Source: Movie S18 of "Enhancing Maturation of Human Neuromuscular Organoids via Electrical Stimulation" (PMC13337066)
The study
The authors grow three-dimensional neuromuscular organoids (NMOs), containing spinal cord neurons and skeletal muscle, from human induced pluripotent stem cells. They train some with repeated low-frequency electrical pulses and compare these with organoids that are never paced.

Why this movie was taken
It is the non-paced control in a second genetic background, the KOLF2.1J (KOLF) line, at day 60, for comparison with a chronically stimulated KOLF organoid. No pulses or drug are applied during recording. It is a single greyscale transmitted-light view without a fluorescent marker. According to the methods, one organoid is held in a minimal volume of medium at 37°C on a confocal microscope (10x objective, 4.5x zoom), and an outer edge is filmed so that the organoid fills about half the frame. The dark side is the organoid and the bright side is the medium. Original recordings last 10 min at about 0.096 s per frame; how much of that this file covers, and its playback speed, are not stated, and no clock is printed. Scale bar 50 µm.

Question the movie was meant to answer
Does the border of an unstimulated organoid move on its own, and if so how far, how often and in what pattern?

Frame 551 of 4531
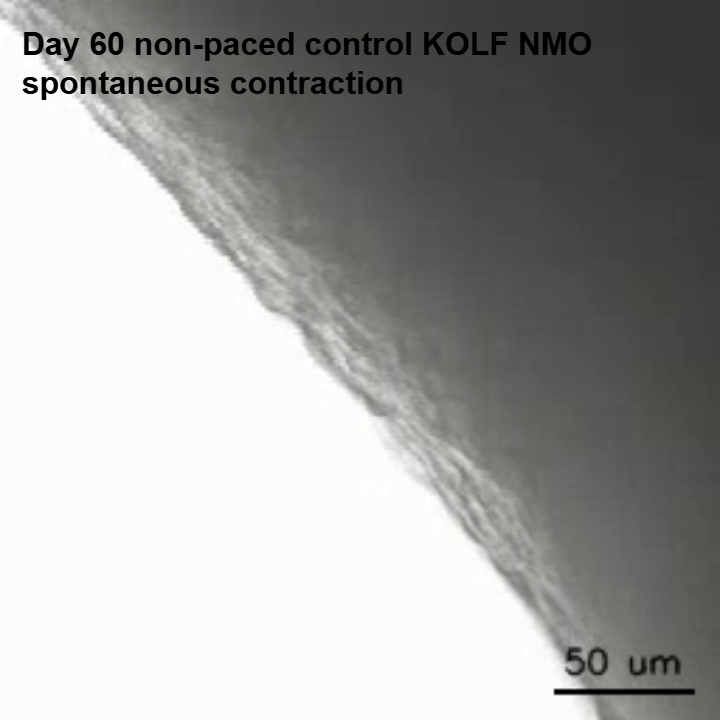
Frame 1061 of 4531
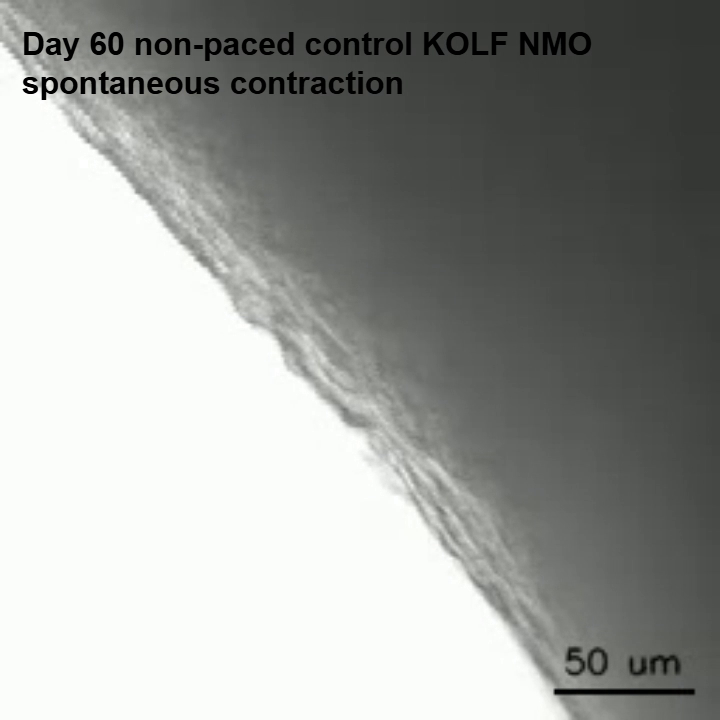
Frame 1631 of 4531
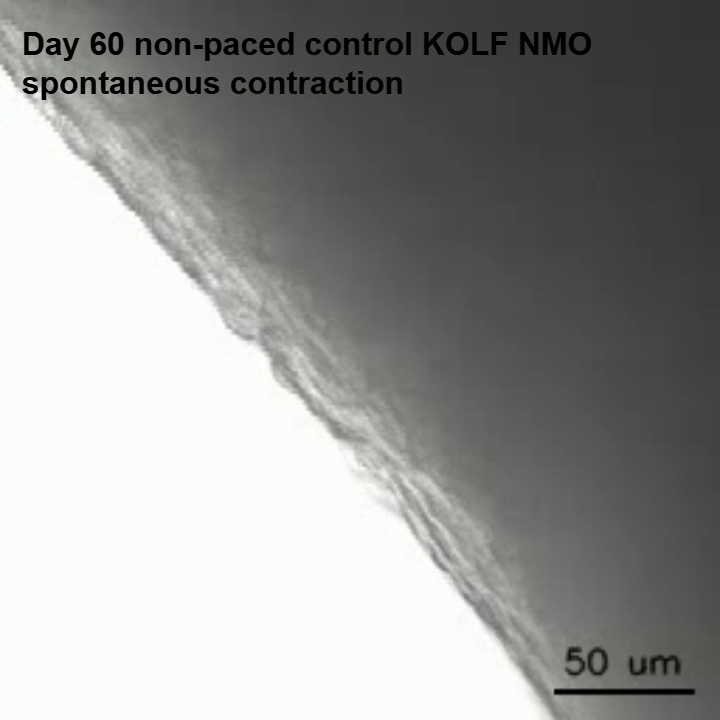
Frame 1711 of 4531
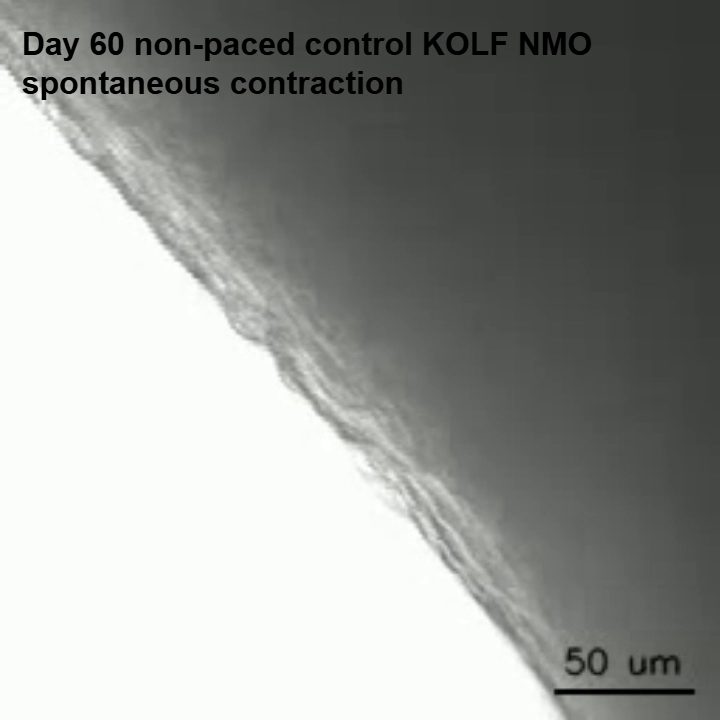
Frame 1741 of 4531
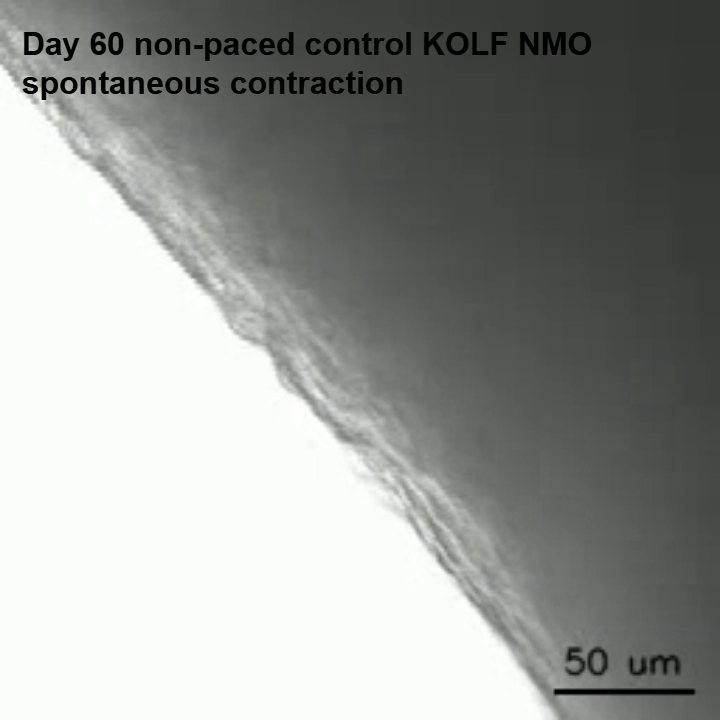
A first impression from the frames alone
A slow, nearly regular rhythm of just under 2 min without stimulation, with intervals shortening each time. Peaks fall near frames 520, 1721, 2801 and 3809, so the intervals are about 1,200, 1,080 and 1,010 frames. That is a little under 2 min if the frames are original. The fourth pull came about when the earlier intervals predicted. Established knowledge: developing spinal networks in embryos generate spontaneous bursts separated by minutes, after which excitability slowly recovers. Inference: the organoid's spinal part could be producing a similar slow network rhythm, although pacemaking myotubes could do the same. The steady shortening is unexplained; warming, potassium build-up or evaporation in the minimal medium volume could raise excitability. Three intervals are little evidence.

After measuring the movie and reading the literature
Untrained nerve-muscle organoid twitches on a slow rhythm
A lab-grown human nerve-and-muscle organoid that was never electrically trained pulled its edge inward four times at slowly shortening, almost regular gaps of roughly two minutes, and one of the other untrained organoids examined showed a fainter version with only three pulls.

Tests that would decide the cause are missing: no neuronal signal or blocker accompanies any spontaneous movie opened, and no recording exceeds ten minutes. So the timing is seen and the source is not.

The first reader's timing is right. In this one untrained KOLF organoid the border is pulled inward four times, with onset gaps of 1200, 1080 and 1016 frames. The shortening exceeds the sampling error, but three gaps fall in descending order by chance one time in six. No other step above 0.22 um appears on the mean border outside the pulls and their aftermath.

The pulls look like muscle. They rise within 16 frames, relax with a constant near 20, oppose the outward drift and are graded along the border. They weaken from 7.1 to 2.1 um, which the finding omits. Measurements leaning towards a mechanical cause are the mostly x-directed motion, a small residual inward offset and the slowing drift. Unequal drift between pulls argues against a fixed-slip trigger.

Real time is uncertain. Methods state 6222 frames; this file and five others hold 4531. The gaps are 98-115 s, or 134-158 s if resampled.

The pattern repeats in one of five other movies. S12, untrained, from the WTC line, has three pulls with onset gaps of 1104 and 1064 frames, but each is about 1 um, one original pixel, and none appears near frame 200 where one would be expected. S8 has only two clear pulls, about 1590 frames apart, plus a sideways jerk. S15 at day 75 is not distinguishable from random. Trained S19 has faster, partly even gaps, and trained S13 mainly one event. No effect of age or training can be claimed from single movies.

Regularity is unlikely by chance in S18 (p=0.006) and S12 (p=0.018), chosen after the fact. The size-interval link in S18 does not repeat in S12 or S8.

The nearest known result is the embryonic spinal cord: mouse cord at E11.5 gives rhythmic episodes about 2 min apart, with depression and recovery; chick is slower. Curare and botulinum toxin abolish spontaneous contraction in related human organoids, yet myotubes also contract in culture. A spinal source is plausible, about 45%, and untested. The cause of shortening is open.

By its legend Figure S10e plots KOLF control traces, but no figure could be opened. I found no interval or rhythm in the text read. The cheapest next step is interval statistics on the authors' existing control recordings.

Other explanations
1. Muscle pacing itself, about 20% (inference). For: human myotubes in culture contract spontaneously and fire action potentials; the ~20-frame relaxation looks like one brief twitch. Against: whole visible border moves together; a related organoid needed transmitter release. Untested here.
2. Chance spacing of irregular contractions, about 25%. For: 3 intervals, chosen post hoc; clear in only 1 of 5 other movies; S15 like random. Against: p=0.006 in S18, 0.018 in S12 on two intervals.
3. Mechanical release or stage/focus jerk, about 10%. For: all three day-60 untrained organoids drift 36-46 um, and in S18 the drift slows; pulls register mostly along x in S18 and S12 and in S15's two later pulls, and S8's first event is also mainly along x; the border stays 0.36-1.14 um inward of the extrapolated drift after each S18 pull, which slowing drift could also produce. Against: movement opposes the drift and relaxes; it is graded; drift between pulls is unequal (26,515, 15,829, 11,463 px2), so not a fixed-slip trigger.
For the SHORTENING, bath or temperature change after mounting in ~50 ul, slowing mechanical settling and network recovery cannot be separated.

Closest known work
NEAREST, PMC3625830 (opened): review; mouse cord episodes highly rhythmic, ~2 min apart at E11.5; rat 2 min at E14.5; depression-recovery model. Same timescale. Differs: nerve activity in animal embryos. Left as new: muscle movement with such spacing in 1 untrained human organoid, faintly in 1 more, without evidence of a neural source.
PMC2857860 (opened): chick cord episodes every ~6 min (E8) and ~10 min (E10); slower.
PMC8346474 (opened): human sensorimotor organoids; spontaneous contractions blocked by curare and botulinum toxin; contraction frequency counted; no minutes-long rhythm in passages read.
PMC4672046 (opened): spontaneously contracting human myotubes; no slow rhythm in passages read.
PMC12232128 (opened): neuromuscular organoids with spontaneous contraction analysis; no rhythm in passages read.
PMC7198714 (abstract opening only): bursts in embryonic rodent spinal cultures.
The original NMO paper (ref. 48, 2020) was not found and not read; it may describe rhythmic activity, so novelty is provisional.

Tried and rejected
Keyframe artefact: spikes ~94 frames apart, 2.5 to 5 times smaller than the pulls. Repeated frames: none among decoded frames; frames in between could not be seen. Fixed-slip trigger: drift per interval unequal. Pulls missed on the mean border: none above ~0.2 um in S18 outside the post-pull windows.
Dropped from my first draft: that trained organoids are simply irregular. In S19 five successive gaps are 232-338 frames, between gaps of 384 and 848, so it may have a faster, loose rhythm; one movie cannot show a training effect.
Failures and limits: first registration failed. In a check four of six S8 patches returned zero (empty or caption areas), so S8 vectors rest on two. Saving S13 ran out of memory; it was judged by frame differences only, with one large event at 2001 and small ones near 2833, 3540 and 3605. The small peak at 1769 in S18 is on the decay of pull 2. Folder other22 was not opened by me and was not used.

